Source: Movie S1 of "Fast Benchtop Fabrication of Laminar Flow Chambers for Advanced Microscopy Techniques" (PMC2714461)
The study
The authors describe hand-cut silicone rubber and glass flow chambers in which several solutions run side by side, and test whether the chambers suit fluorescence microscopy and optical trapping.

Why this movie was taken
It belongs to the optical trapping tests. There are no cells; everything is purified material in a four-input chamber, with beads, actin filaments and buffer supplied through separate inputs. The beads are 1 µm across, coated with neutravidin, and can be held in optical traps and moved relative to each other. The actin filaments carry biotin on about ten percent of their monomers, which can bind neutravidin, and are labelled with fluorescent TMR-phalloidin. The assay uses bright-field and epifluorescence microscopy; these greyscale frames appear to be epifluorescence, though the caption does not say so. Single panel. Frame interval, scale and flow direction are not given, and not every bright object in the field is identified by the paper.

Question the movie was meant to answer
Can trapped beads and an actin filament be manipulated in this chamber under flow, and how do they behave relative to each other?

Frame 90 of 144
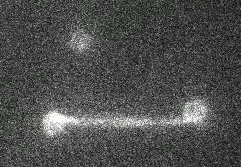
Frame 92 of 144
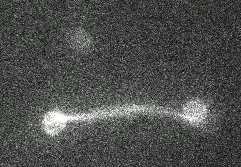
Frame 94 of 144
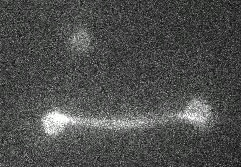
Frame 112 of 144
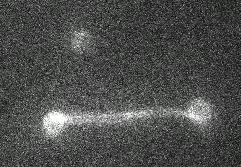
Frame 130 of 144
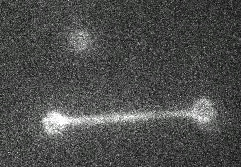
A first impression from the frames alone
The span between contacts lengthens more than straightening explains: possible peeling or sliding of bound actin on the second bead. Frames show two nearly straight spans, at frame 90 and frame 144. By eye, the bead-to-bead distance is about 5% larger at 144, and my notes estimated about 8% for the visible filament. The strongly arched frame 82, where slack is visible, also seems to have a shorter traced contour than the final straight span. Established knowledge: actin hardly stretches at forces that leave weakly trapped beads in place. Inference: filament must be supplied from somewhere. Actin could unpeel bond by bond from the bead, slide, swing out as the bead rotates, or have been hidden in depth. Peeling would make the bead a small adhesion test, with biotin-neutravidin links released one by one or only loosely engaged.

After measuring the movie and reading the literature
Actin span lengthens as hidden slack straightens out
In one bead-actin-bead assembly the span grows about 8% as the second bead is drawn away; part of the gain is hidden slack and part probably the bead turning, while sliding looks unlikely and a little peeling is not excluded.

This rests on one dumbbell in one movie, with no depth information and no second case. The lengthening is measured; its cause is inferred.

An actin filament held by one trapped bead is caught near its free end by a second bead and slowly drawn taut. The beads sit 138 px apart through frames 37-76 and 149 px apart at the end. All 13 of 13 last frames exceed the longest distance of the loose period. The traced in-plane contour rises too, from 138-139 to 149 px, and even the strongly arched frame 82 measures only 141 px. The first reader was right that visible straightening does not account for it.

Some of the length was there all along. While loose, the filament image is nearly twice as wide as at the end, a sign of movement or depth that a tracing cannot follow. An intensity step along the filament acts as a natural mark. It lay 95 px from the first bead under flow before capture, 87 px while loose and 91 px when taut. It did not change within the static period, and shifting the bead image alone moves the fit by 0-1.3 px. That stretch never touches the second bead, so peeling or sliding there alone cannot explain its change. Why it ends 4 px short of its flow-stretched place is not explained.

The second bead also turns. The filament at first enters below the bead's centre and at the end level with it, and the short tail beyond the bead turns by about 14 degrees while the mirrored side does not. An earlier 40 degree estimate from the bright patch included the entering filament; without it the patch turns about 8 degrees. In-plane turning is therefore modest, worth about 3 px. With 4-6 px of slack, some 2-4 px of the 11 remain unassigned.

Sliding should shorten the tail, and its signal is the same at start and end of the lengthening. Peeling should shrink the patch and might give steps; neither is seen, but bleaching, uneven light and noise of 0.9 px make these weak tests. I leave peeling of more than 2 px at about 20%. A frame-by-frame swing test was spoiled by a correlated mirror control.

The source paper says only that bead and filament become tightly linked; Fig 5B shows the taut end state, and Material S1 could not be opened. Rotation of dumbbell beads under tension is already described (PMC6073448). The observation is real; its most likely causes are ordinary.

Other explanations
1. Peeling at the span-facing edge of the contact, more than 2 px (about 20%). For: the bead-2 side of the mark gains 7 px (50.3 to 57.3), more than slack share plus in-plane turning (about 5 px). Against: growth shows no steps, patch contrast stays 0.09-0.13, patch signal relative to bead does not fall steadily (7.3k at frames 45-54, 9.5k at 97-106, 7.5k at 137-144). Bleaching, uneven light and the entering filament weaken the last two, and smooth peeling would give no steps.
2. Sliding across bead 2 (about 5%). Predicts a shorter tail. Against: tail signal is 6.6+/-1.3 at frames 41-56 and 6.7+/-0.8 at 133-144, and 7.2k v 7.5k after bead subtraction. For or unclear: tail signal does fall between frames 35-38 and 45-54 (14.1k to 7.2k), before the lengthening.
3. Slack alone (about 8%). For: within the size a wormlike-chain estimate allows, 4.9-7.1 px at 0-0.02 pN with Lp 17 um, up to 13.4 px with Lp 9 um. Against: exit level and tail turn.
4. Elastic stretch (<1%): established actin stiffness rules out 8%.
5. Drift, tracking or lighting artefact (about 1%): reference beads steady, 13 of 13 late frames longer.

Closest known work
Nearest: PMC6073448 (opened), a review stating that tension on an actin dumbbell may make the microspheres rotate in the trap, with the filament bending near its attachments. Same effect; here one example is visible by fluorescence. Left as new: only that illustration.
PMC6748826 (passages): actin dumbbells with pretension and non-linear end compliance; no imaging of the attachment.
PMC7895523 (passages): same dumbbell type; nothing on the attachment turning.
PMC3411724 (passages): off-centre DNA attachment makes bead position differ from tether length; same geometry, other molecule.
PMC9355349 (passages): ezrin complexes slide along F-actin under load; different linker, and sliding is not supported here.
Source PMC2714461: same movie, effect not mentioned.

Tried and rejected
First bead-1 fit ran off from frame 5; replaced by a bounded fit. A 40 degree patch turn was withdrawn as evidence for rigid turning after the entry-side control gave about 8 degrees. Bead-subtracted tail angle turned 13 degrees (29 to 42), not 40. Reversible-swing test: mirror control also correlated. Exit slope did not predict tail angle (rho 0.08). Patch axis too noisy. Stepwise growth sought, not seen. Fluorescence conservation for hidden length not used because of bleaching and uneven light.

